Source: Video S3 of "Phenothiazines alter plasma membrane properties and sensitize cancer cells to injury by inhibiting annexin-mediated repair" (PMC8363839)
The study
The authors ask how phenothiazine drugs, mainly trifluoperazine (TFP), affect plasma membrane repair and the annexin proteins involved in it, using injured cancer cells, artificial membranes and simulations.

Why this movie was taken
It is the no-drug condition for annexin A4 (ANXA4), paired with another movie in which 15 µM TFP is present. No cells are filmed. Flat lipid bilayer patches (POPC/POPS, 9:1) with free edges lie on a continuous primary bilayer on mica, as a model of the membrane near a wound. The patches are stained with the membrane dye DiD, shown in grey; brightness reports membrane, not protein. Recombinant human ANXA4 is added in buffer containing calcium; the methods describe adding protein during imaging. Single panel, time-lapse epifluorescence, 40x objective, 22 °C. The printed clock is in minutes and seconds, from 00:00 to 08:20. No scale is given. The label "ANXA4 protein" names the treatment, not a structure.

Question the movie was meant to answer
Does adding ANXA4 without the drug change the membrane patches, and if so how, where and when?

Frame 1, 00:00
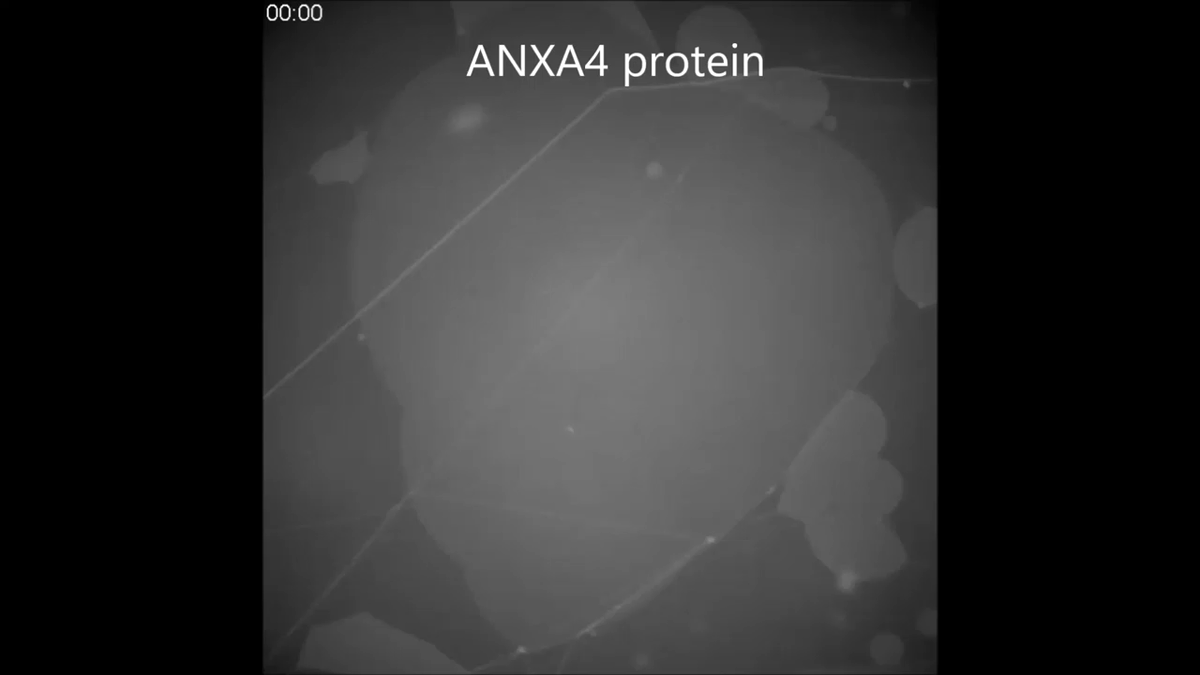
The large patch is a second lipid bilayer lying on the continuous primary bilayer that covers the mica, so DiD is brighter where the two stack and dimmer where the primary bilayer lies alone. Smaller patches surround it. Each patch ends in a free edge, standing in for the torn rim of a wounded plasma membrane. About a tenth of the lipid is POPS, whose negative headgroups let annexins bind when calcium is present. In a wounded cell, calcium entering through the hole drives this binding. In other work, ANXA4 assembles into trimers on the membrane and curves it, so that patches roll up starting from their free edges; in cells this curvature is thought to help pull wound rims together (PMC5696365). In that kind of model the primary bilayer also binds ANXA4, but strong adhesion to the mica keeps it from rolling (PMC6037701). Without TFP, this movie tests what ANXA4 does to the patches.

For now the patches look flat and intact: the large one has a smooth, continuous outline, nearly even DiD apart from uneven illumination, and no thick folded rim. Straight bright lines crossing both patch and surroundings are probably mica steps or lipid strands, though one coincides with part of the patch's border and might pin it. DiD cannot show whether ANXA4 has already bound.

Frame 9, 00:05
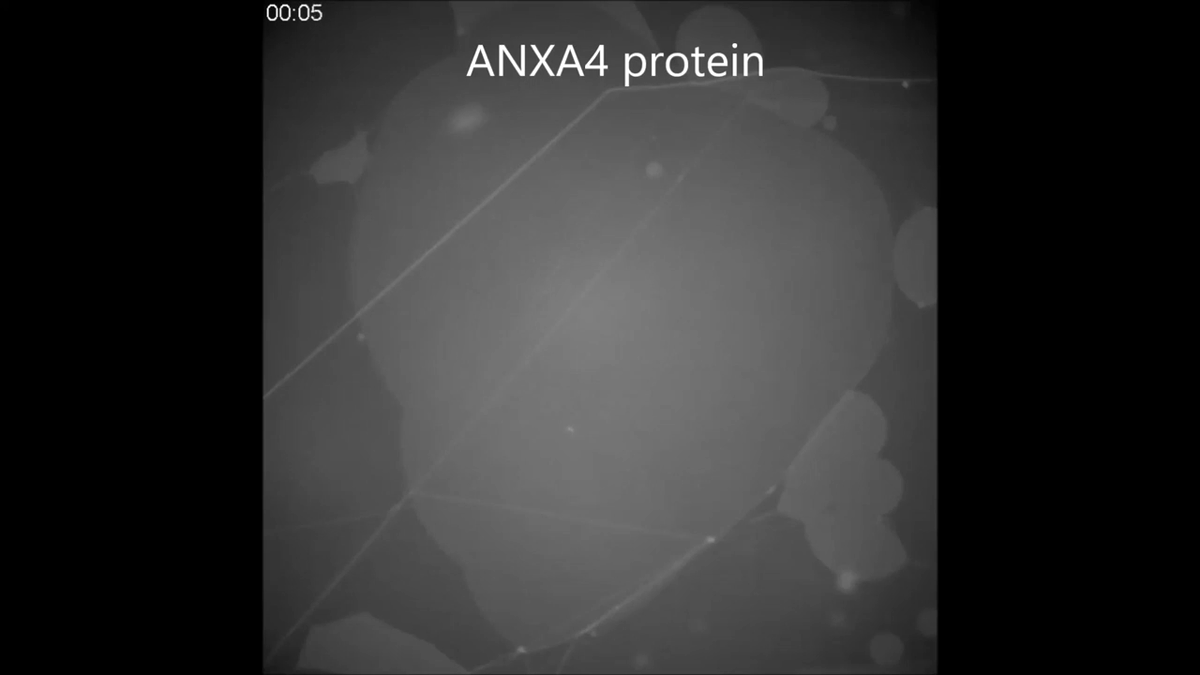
The patches have not responded yet: over these five seconds the large bilayer keeps the same smooth outline, its neighbours keep theirs, and no free edge has thickened or drawn back. The membrane therefore remains spread flat on the primary bilayer, and any ANXA4 already bound is not yet bending it enough to lift a rim. Either the protein is still mixing and diffusing to the surface, or too little has bound so far. DiD cannot tell these apart, and the moment of addition is not marked.

The line crossing the large patch now looks continuous, but it was already faintly there, and other faint lines sharpen with it, so this is probably video compression resolving weak detail rather than a fold or crack forming. These lines run straight on beyond the patch edge, which still fits steps in the mica or features of the underlying bilayer better than an ANXA4 effect.

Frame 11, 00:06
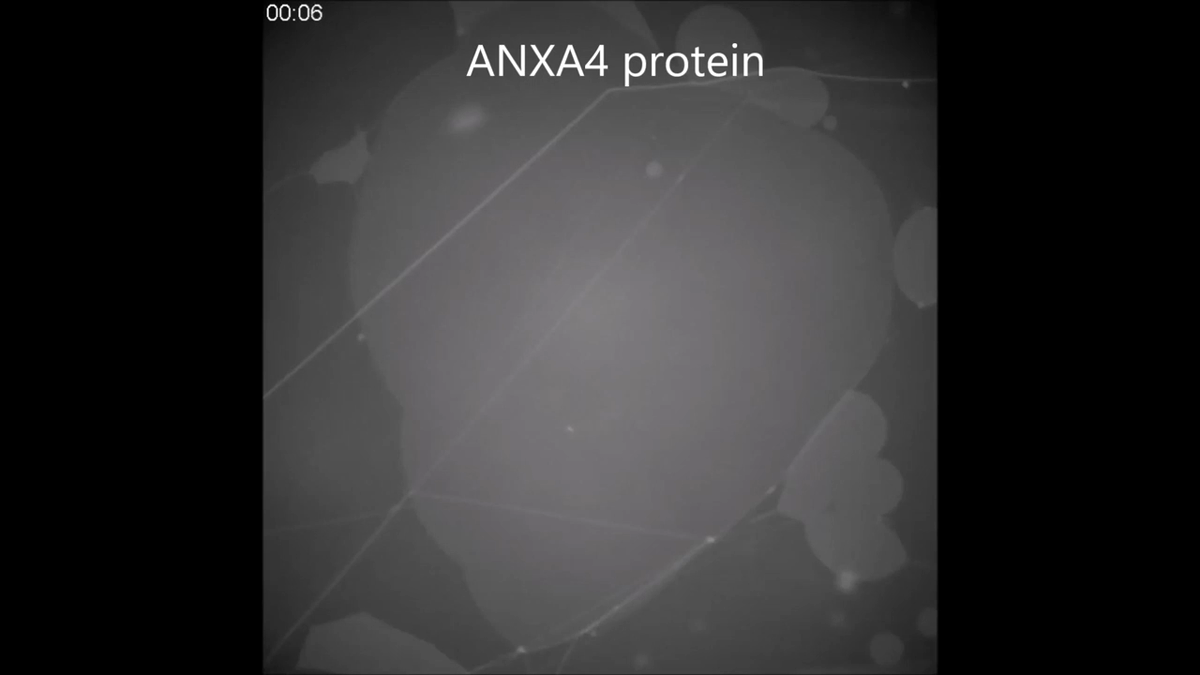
The membrane patches have not changed in this second: the large bilayer and its smaller neighbours keep the same smooth free edges, with no thickened rim, retreat or new hole. The faint tint and slight shift in tone across the large patch come from video encoding, so they say nothing about membrane or protein. The line crossing the patch and the small bright spot in its interior, probably a bit of stuck lipid, also stay where they were.

One second is short compared with the time added protein needs to mix and settle onto the surface, so this stillness says little about what ANXA4 can do. It does show that the patches are stable by themselves on this timescale, a useful baseline: edge tension alone is not visibly pulling the rims inward, so a later retreat would need a new force or weaker adhesion to the bilayer below.

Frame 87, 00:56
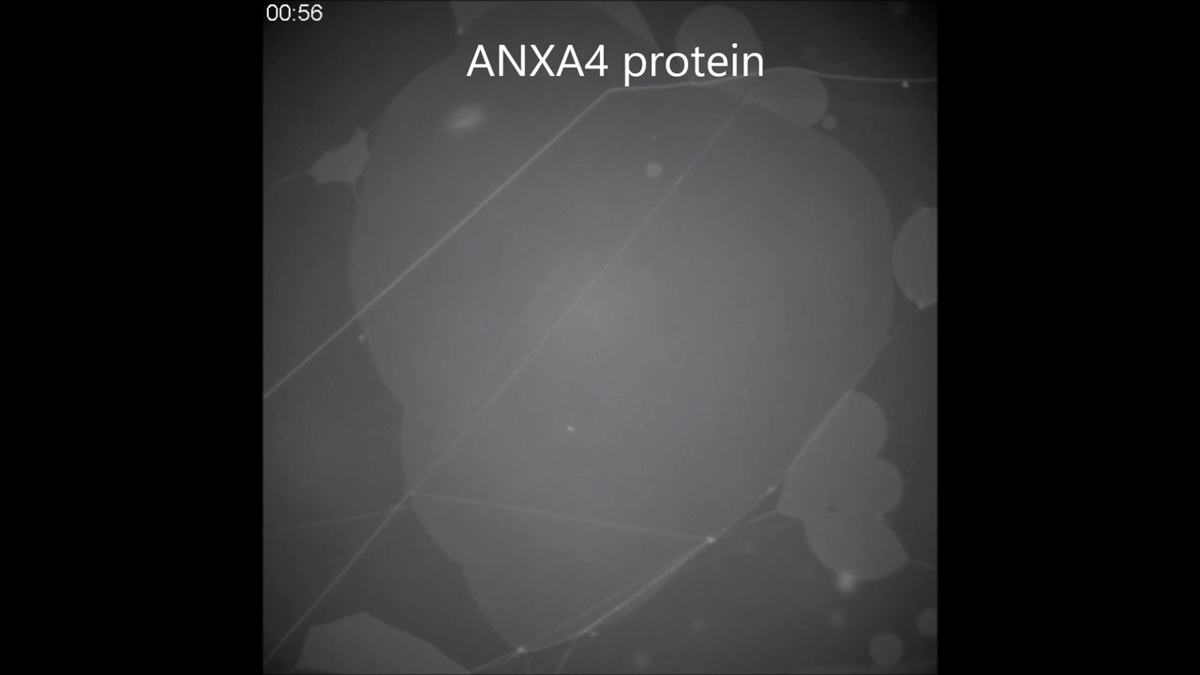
The membrane patches still hold flat, with no visible answer to ANXA4 nearly a minute into the recording. The large bilayer keeps the same smooth free edge all the way round, the lobed neighbour and the smaller discs keep theirs, and no rim carries the thick, DiD-rich band that rolled membrane would make. Adhesion to the primary bilayer therefore still outweighs any bending force at the edges. This longer quiet period strengthens the baseline: edge tension and imaging light alone do not make the patches retreat over this time.

A tiny dark spot in the lobed patch is clear from about 00:15 and then does not grow. It could be a small pre-existing defect that the blurrier early video hid, so I would not call it a new hole.

ANXA4 may not yet have been added, may still be diffusing to the surface, or may be bound below the density needed to bend membrane; DiD cannot separate these.

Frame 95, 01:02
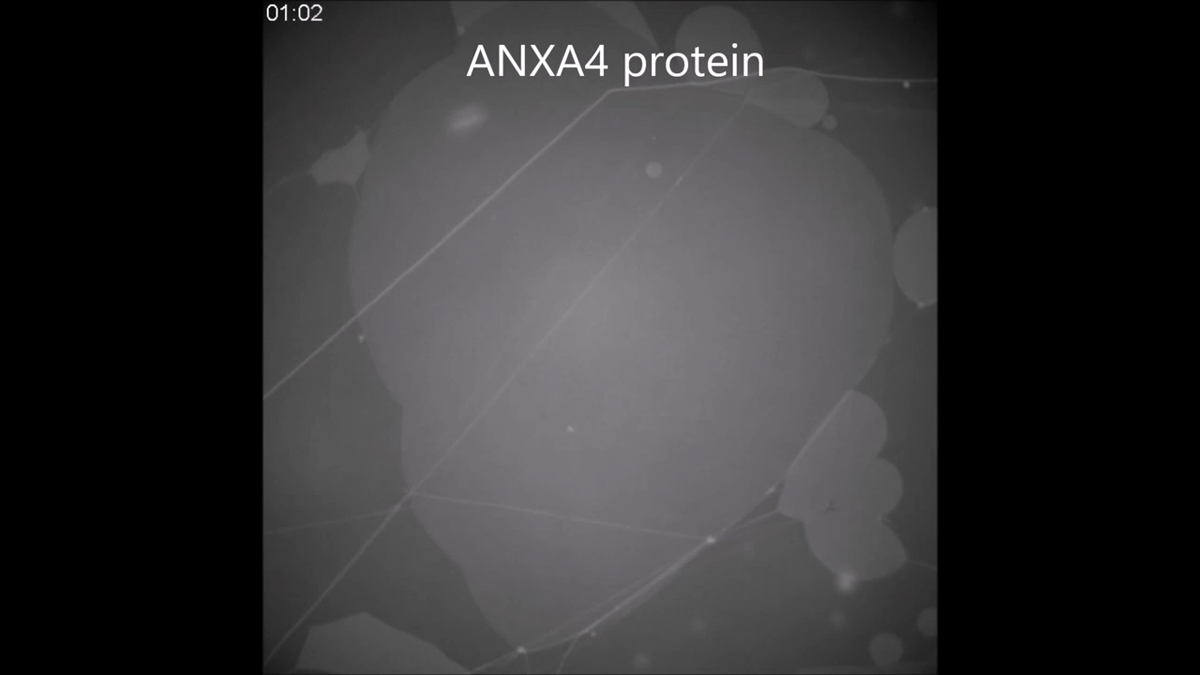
The patches still lie flat, but the preparation has probably just been disturbed, perhaps by the protein addition itself. From about 00:57 the whole field brightens, by roughly 7% at 01:02. The bare primary bilayer brightens along with the patches, so this is a change in illumination or light collection, not membrane gathering anywhere. A pipette or a moving liquid surface above the sample could do it, which is why I suspect the addition of ANXA4, though nothing marks that step and the label has been on since the start.

The membrane itself gives no answer yet: the large bilayer and its smaller neighbours keep their free edges in place, with no DiD-rich rolled rim and no new bare primary bilayer, so adhesion to the membrane below still holds. The tiny dark spot in the lobed patch looks slightly more angular. If it is a real defect, its rim is a free edge inside the patch, where bound annexin could start to peel membrane. The difference is close to the variation between neighbouring frames, so I would not yet call it an opening hole.

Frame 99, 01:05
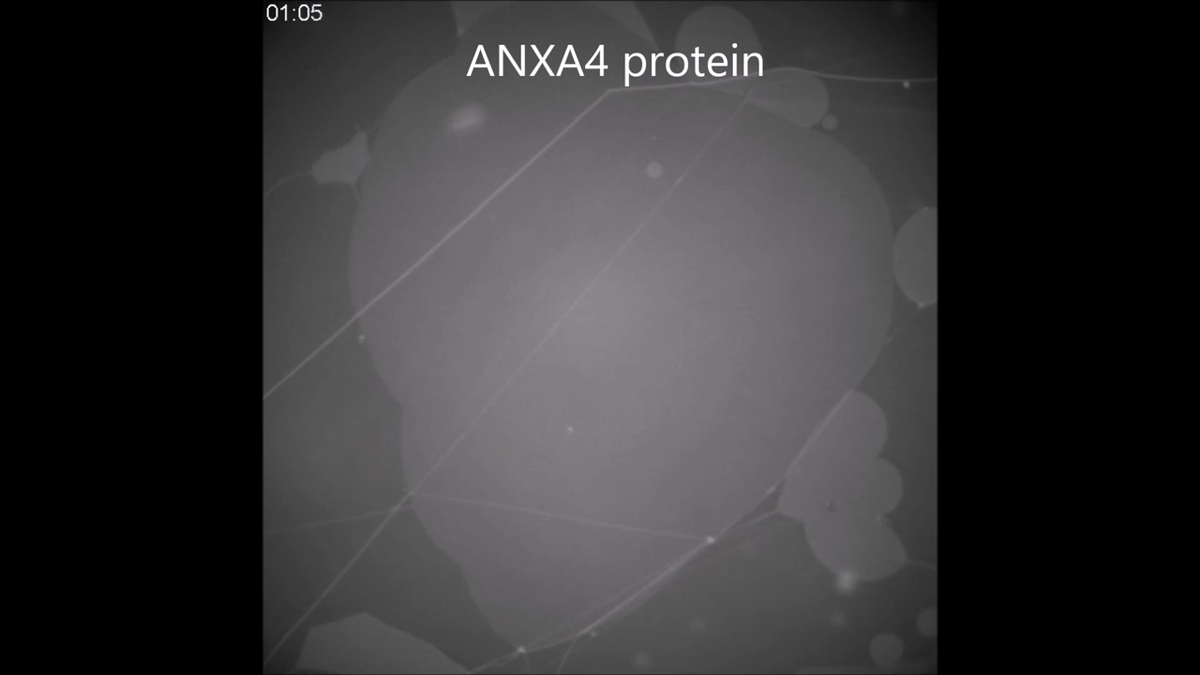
The membrane patches have still not visibly responded to ANXA4: over these three seconds the large bilayer and its neighbours keep every free edge in place, with no rolled, DiD-rich rim and no newly bared primary bilayer. The field-wide brightening adds about 2% more and affects patches and primary bilayer alike, so it still reports the optics or the liquid above rather than the membrane. If protein has just been added, it would still need time to diffuse down: in the same kind of model, rolling is typically delayed by 1–3 minutes for this reason (PMC6037701).

The dark spot in the lobed patch has not grown further, which weakens the hint in the last note that it was enlarging. If it is a real hole, its rim is stable for now, so neither edge tension nor any bound ANXA4 is pulling it open. DiD cannot show whether binding has begun.

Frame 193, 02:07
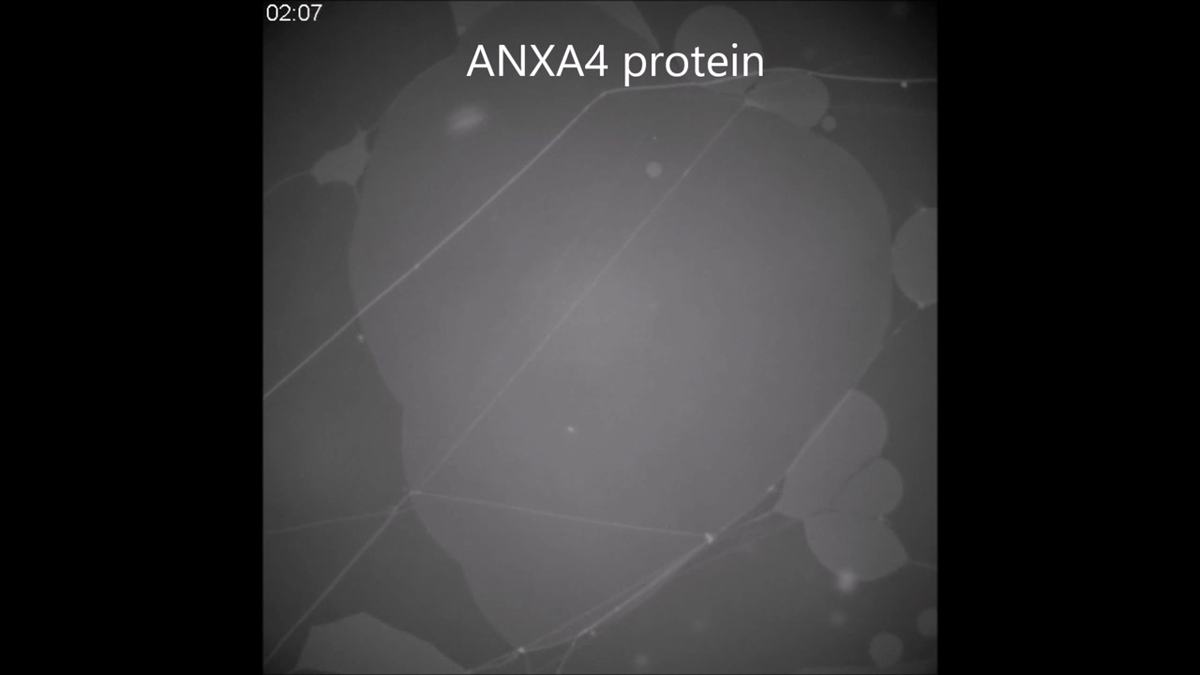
The membrane is starting to give way at its junctions, the first structural change here that exceeds frame-to-frame flicker. The lobed patch still shows only its small dark spot at 01:56, but faint seams appear by about 02:02, and by 02:07 narrow dark seams run out from that site and divide the lobes. The spot was therefore probably a real weak point where the lobes met, and the seams expose new free edges. At the upper side, the small patch touching the large one also has a more distinct, pointed contact. The outer rims have not rolled or visibly retreated.

Before this, the liquid was probably disturbed: the extra brightness peaks near 01:30, drifts across the field and largely fades by about 02:00, while the angled strand's corner bends from about 01:15 and the patch stays put. That strand is therefore more likely a movable lipid thread than a mica step. If the disturbance that began near 00:57 was the addition of ANXA4, the first seams follow about a minute later, which fits the published diffusion delay. Bound ANXA4 may then be adding bending stress, so poorly joined membrane parts first; mechanical disturbance could contribute, and DiD cannot show binding.

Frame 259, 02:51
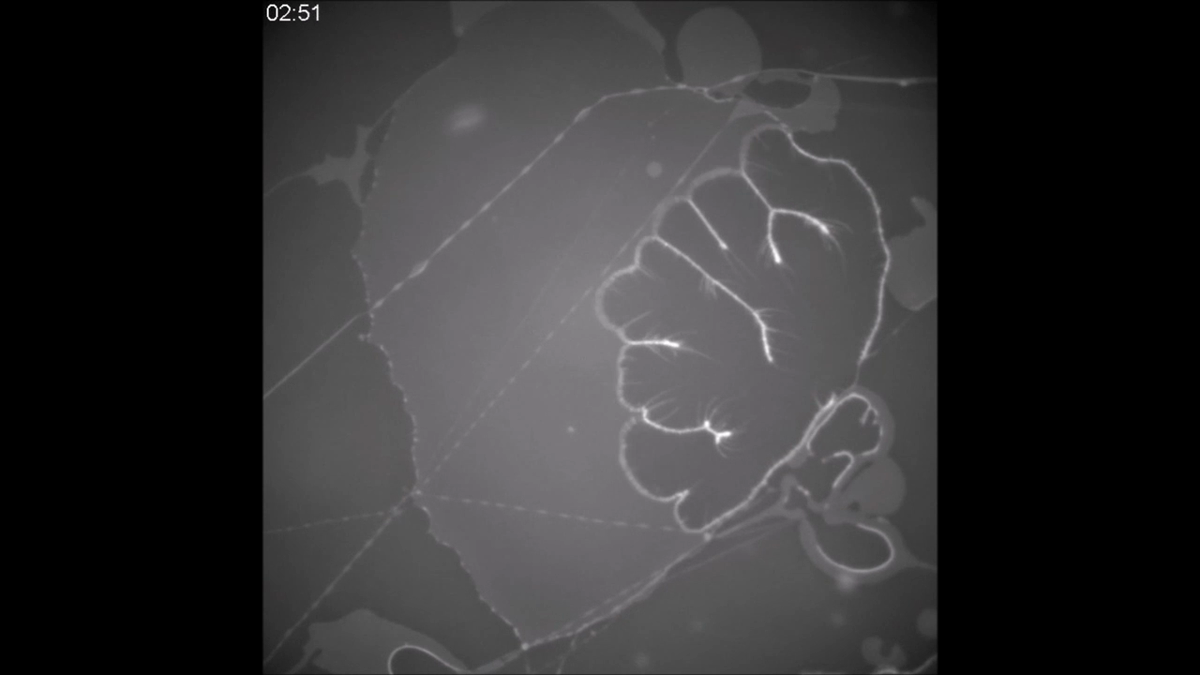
The patches are now rolling up from weak points at their edges, probably because ANXA4 trimers on POPS bend the membrane harder than adhesion can hold it. The warning comes first: by about 02:15 to 02:20 the straight strands bead, the borders roughen and a small slit opens at the large patch's rim beside the lobed patch. Only then, at about 02:28, does a DiD-rich roll open in the lobed patch. The slit, by then a small loop, takes off at about 02:34 and by 02:51 has cleared about half of the area that this front will bare, or is close to half of the patch, leaving dimmer primary bilayer behind it. In other work ANXA4 rolling likewise starts at a few discrete points on the edge and runs inward (PMC6037701). Slow onset then fast spread suggests that enough protein must bind before a weak edge gives way.

The front advances as lobes, and rolled membrane gathers into bright branched ridges where they meet. Part of the old rim stays as a bright strand, so peeling probably began just inside it and also rolled that strip outward. The opposite edge retreats only slightly, while the primary bilayer stays intact.

Beading shows that the strands are probably lipid tubes, not mica steps. DiD shows membrane moving, not ANXA4 binding.

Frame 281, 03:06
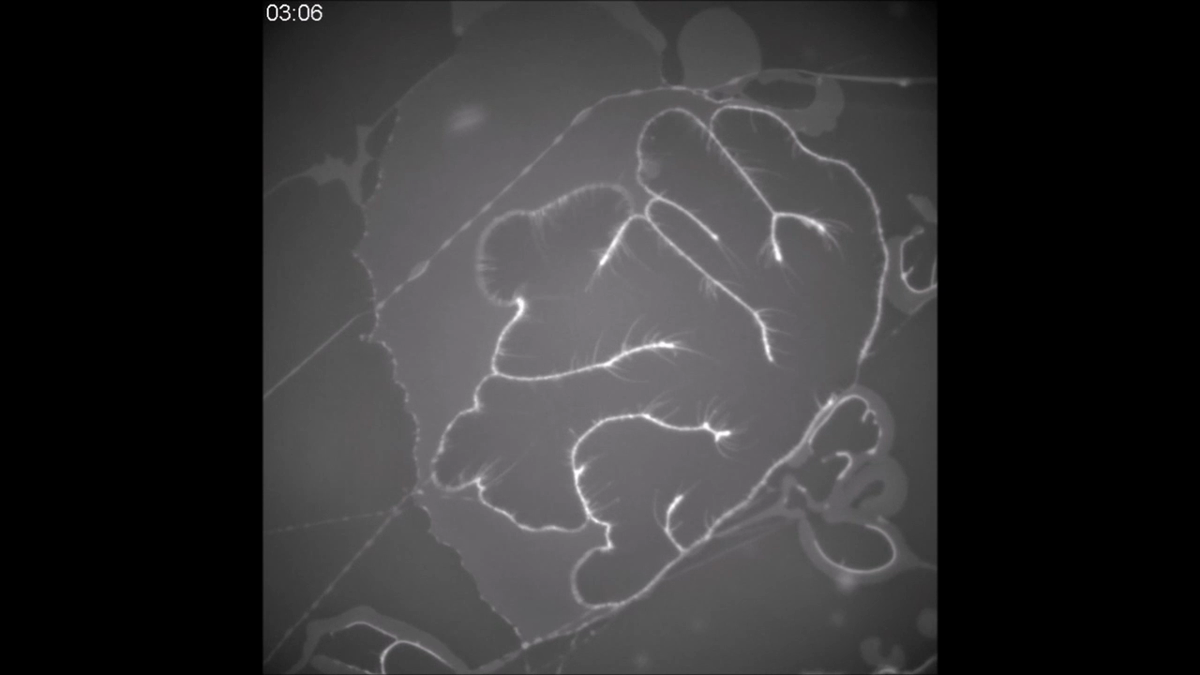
ANXA4 is probably still driving the rolling, but the front now advances in bursts rather than evenly. It clears most of the large patch's middle and nearly reaches the opposite rim, which itself barely retreats. Moving lobes have broad, soft rolls; stalled stretches are thin, DiD-rich and fringed with fine threads. One stretch facing the patch's upper half stalls by about 02:56. A small lobe breaks through it near 03:01 and expands quickly, leaving the old roll's ends as bright stubs. Rolled membrane therefore probably tightens or sticks until bending force wins at one weak point, although motion blur may exaggerate the width of moving rolls.

Established ridges stay put and lengthen only where neighbouring lobes meet, so they are likely anchored. The beaded tubes crossing the patch disappear as the front passes, presumably gathered into the rolls.

Separate patches are also peeling, one beside the old rim by 02:58, which fits protein building up everywhere. The round patch near the top remains flat, so susceptibility varies locally.

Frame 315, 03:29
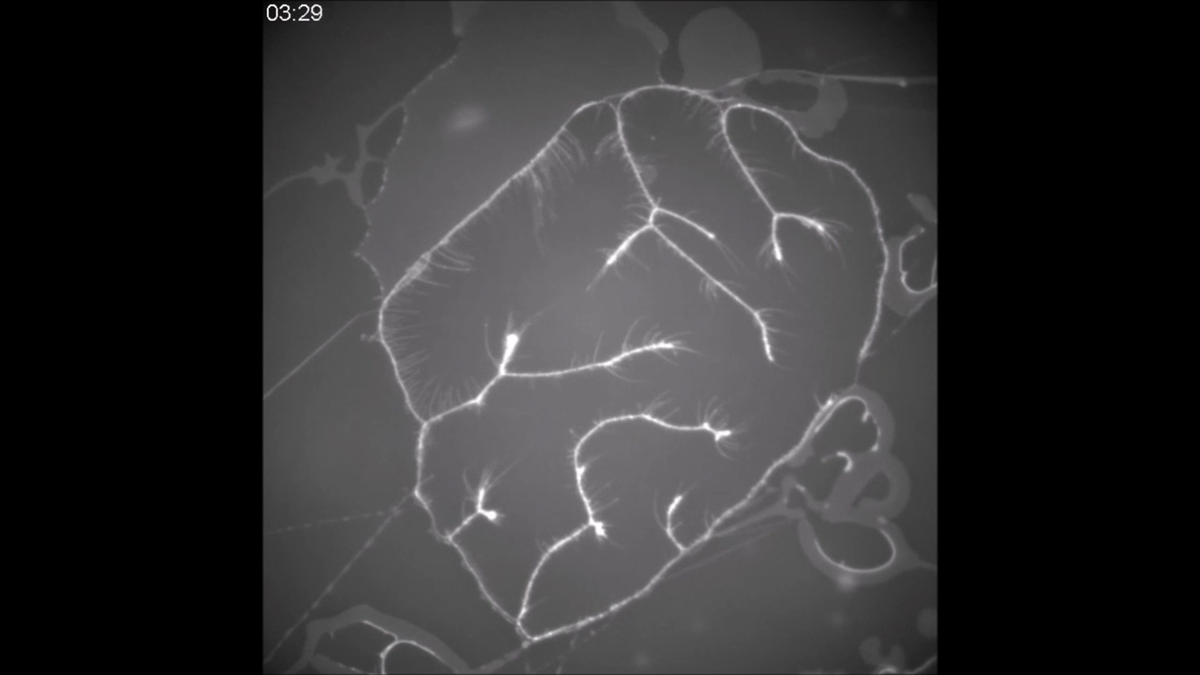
ANXA4-driven rolling, if that is the force, now finishes across most of the large patch. It stops where the front runs out of flat membrane or meets an obstacle. The upper lobe sweeps to the opposite rim by about 03:14, and the lower lobes clear their side in the same few seconds. Front and old rim then form a single DiD-rich cord, and little moves afterward.

The thick diagonal tube halts the front, leaving a flat sheet beyond it whose own outer edge draws back only slightly. That tube may pin the membrane or mark a boundary between two sheets. So my earlier suggestion that the front simply gathers up such tubes does not hold for all of them. Only the upper corner keeps creeping, closing against the tube by about 03:22.

The broad, moving roll thins on stopping and leaves fine threads across the bared primary bilayer, probably lipid tethers still attached there. Broken roll ends shorten into bright bulbs, suggesting tension along the rolls.

